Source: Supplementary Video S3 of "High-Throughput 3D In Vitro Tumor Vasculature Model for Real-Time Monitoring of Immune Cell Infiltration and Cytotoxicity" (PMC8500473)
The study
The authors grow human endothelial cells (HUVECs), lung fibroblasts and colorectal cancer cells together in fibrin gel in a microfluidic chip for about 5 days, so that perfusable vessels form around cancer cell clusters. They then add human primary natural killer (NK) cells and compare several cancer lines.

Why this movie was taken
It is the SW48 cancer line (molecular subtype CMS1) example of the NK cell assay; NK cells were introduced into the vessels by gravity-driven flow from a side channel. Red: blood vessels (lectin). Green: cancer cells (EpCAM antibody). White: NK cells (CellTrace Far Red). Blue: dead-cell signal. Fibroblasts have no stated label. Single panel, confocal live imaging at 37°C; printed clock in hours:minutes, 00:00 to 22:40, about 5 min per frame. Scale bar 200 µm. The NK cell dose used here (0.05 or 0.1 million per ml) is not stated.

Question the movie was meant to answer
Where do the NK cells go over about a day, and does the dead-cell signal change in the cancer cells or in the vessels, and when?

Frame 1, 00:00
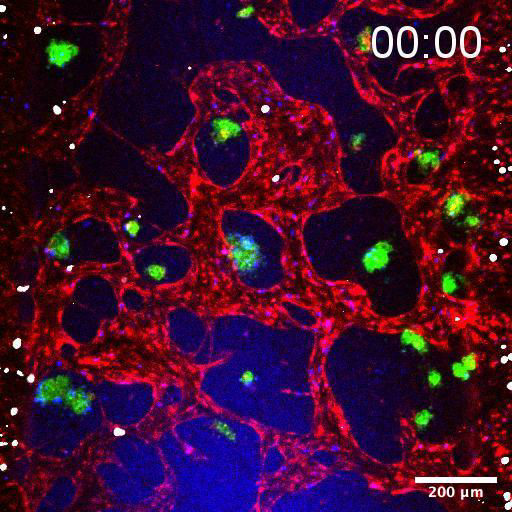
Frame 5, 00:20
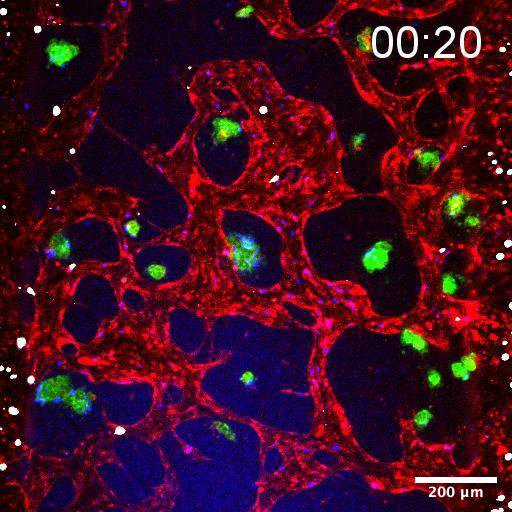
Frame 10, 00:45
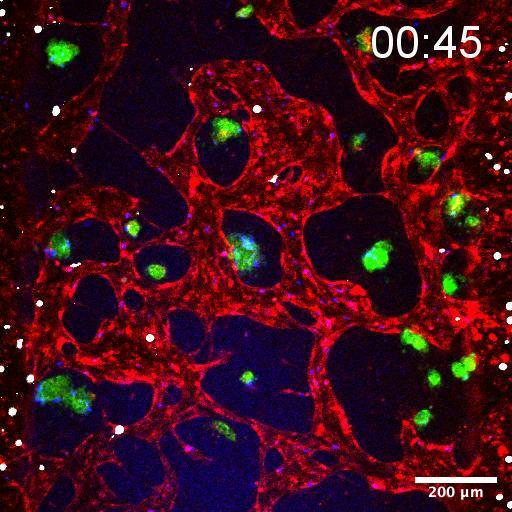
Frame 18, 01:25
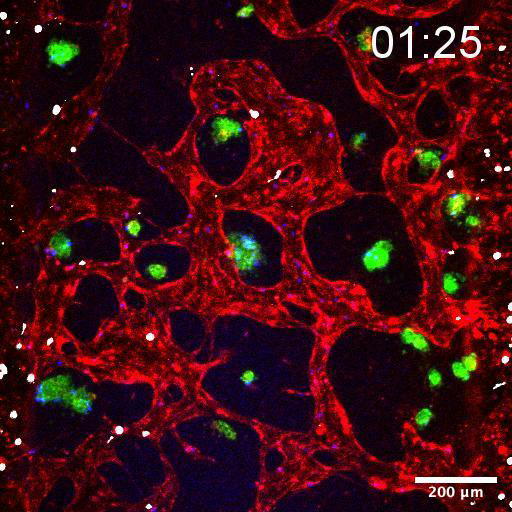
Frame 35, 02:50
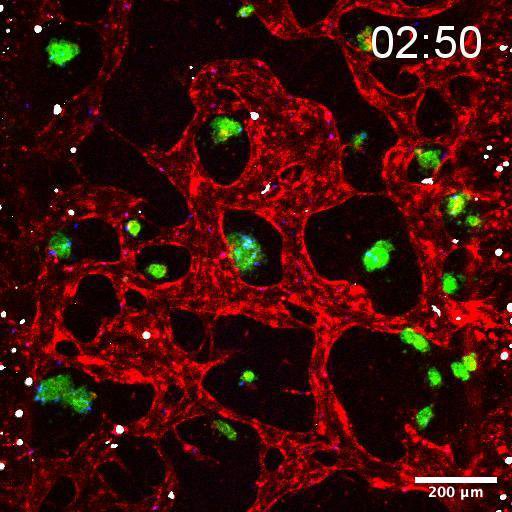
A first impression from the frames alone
Clusters already carrying death at the start are mostly the ones with strong death at the end. Frames: central, left-island and lower-left clusters carry dead-cell signal at 00:00, lose much of it by about 07:30, then regain it strongly. The right-central cluster starts clean and stays clean after nearly an hour of apparent NK contact. Exceptions are the upper-left cluster (clean, later strongly marked) and the small vessel-wall cluster. Inference: stressed or poorly nourished clusters may show more NK-activating ligands or be looser and easier to enter. Alternatively the left side simply receives more NK cells.

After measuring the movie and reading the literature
No clear link between early and later death
In one movie of natural killer cells attacking colon cancer clusters, three clusters that already held dead cells lost and then regained the death signal, but across 19 clusters starting death was not measurably linked to later gain, which was larger on the left side where most killer cells were.

The proposal was that SW48 clusters already holding dead cells are mostly those NK cells later kill. Two controls it needs, NK-free chips and ligand stains, do not exist here.

The visible part holds for 3 of 3 named clusters: central, left-island and lower-left start blue, fade by about 7.5 h and turn blue again. The contrast fails. The right-central cluster has blue spots from the first frame, close to left-island's in peak and area, hidden in the merge by strong green. It began with dead cells, was touched by an NK cell for about an hour, and gained none.

Across 19 clusters start and later gain are not measurably linked (rho 0.07, interval -0.50 to 0.56). Three of 4 high starters and 4 of 15 low starters gained (p 0.12), so the first reader's impression has the right direction but is within chance, and the largest gain began low. Neither half of the field nor contacted clusters alone show a link. With so few clusters a moderate link could be missed. HT29 showed none but little killing; LoVo had too few objects, though one LoVo cluster without clear blue at 12:00 gained it later.

The early fall looks like loss of signal: gel haze, vessel puncta and all four cluster hot spots measured decline together. Bleaching, washout and dye exhaustion are not separated.

The late rise is larger on the left (rho -0.64) and with NK contact (0.61), and NK number more than doubles on the left only. In the central cluster new blue spreads in the lower half after NK entry, away from the old patch; left-island jumps after an NK group arrives. But NK contact as the general cause is only partly supported. Onsets follow contact no more often than chance (8 of 12, 7.7 expected). Hourly gain is higher during contact in nearly all of 14 clusters, but shared trends and NK halo inflate that, and a wider mask weakens the contact link to 0.50 and removes most of one cluster's gain. Some right-hand clusters were contacted long with little death, and some rises had no visible contact. In lower-left and upper-left, old and new blue overlap above chance.

The paper shows the central killing in Figure 5A and pooled starting and late death in Figure 6B, without a per-cluster comparison. What is left is a real fade-and-return in three clusters, a misread contrast, and no demonstrated prediction.

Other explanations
A. Pre-stressed clusters are more killable (first reader), about 10%. For: 3 of 4 high starters gain, 4 of 15 low starters do (p 0.12); early-hot areas gain more in lower-left (55 vs 24) and upper-left (119 vs 82); early vs late rho up to 0.44 (p 0.058). Against: rho with gain 0.07; left half 0.17 (p 0.67), right half -0.31 (p 0.38); contacted clusters -0.02 to 0.14; with contact and side held -0.28 to -0.34; central and left-island gain less where they began hot. NKG2D, HLA class I and compactness untested.

B. Spontaneous death without NK cells as main cause, about 12%. For: left-island at about 10.6 h and top-centre at 18.8 h rose with no contact seen, R2b and R3 had none in the prior 2 h (4 of 12 onsets); onset timing is at chance. Against: apart from top-centre (+12), the four near-uncontacted clusters changed by -0.6 to 1.8. Those four are all on the right, so side confounds this.

C. Imaging artefact as main cause of the rise, about 3%. Drift <0.6 px; the small global brightening at about 20 h starts after most gains; gains in upper-left (90), central (47), left-island (47) survive the wide NK mask. NK halo explains most of small-wall.

D. Left-right difference in depth, dye access, NK state or cluster properties rather than NK number, about 10% as main cause; it probably contributes.

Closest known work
PMC8500473 (opened, source; nearest): same movie, same NK-then-death sequence, and the central cluster in Figure 5A; differs in pooling clusters and not testing starting death.
PMC7786051 (opened, passages): NK killing of colorectal spheroids tracks infiltration, exposure time and cell line; differs in no vessels and no prior-death predictor in the passages read.
PMC8410835 (opened, passages): single T-cell contacts often fail and sublethal hits add up with local density; resembles the one right-central contact without death; differs in cell type and reporters.
PMC1828617 (opening only): NK cells serially kill.
PMC6449444, PMC6391774 (openings only): NKG2D ligands in tumours and NK recognition, the first reader's mechanism in general.
A search on prior death predicting NK killing of spheroids gave no direct match among titles and openings. Left as new: only a non-significant per-cluster test in one field.

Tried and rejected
Mean, fractional area, five thresholds, absolute area, early windows at 0-0.4 h and 1-3.3 h (to avoid haze), partial correlations, each half alone, contacted clusters only, and pixel maps: none gave a significant link of starting signal with gain. EpCAM brightness (-0.11, p 0.63) and size (0.26, p 0.26) also failed. Rejected from my own first account: that onsets follow NK contact more often than chance (8 of 12 vs 7.7 expected), and that all clusters' late blue is in new places. The top-right object was dropped because an immobile white object inflated its contact count. NK contact is overlap in projection, an upper bound. Clusters in one chip are not independent; p-values are descriptive.

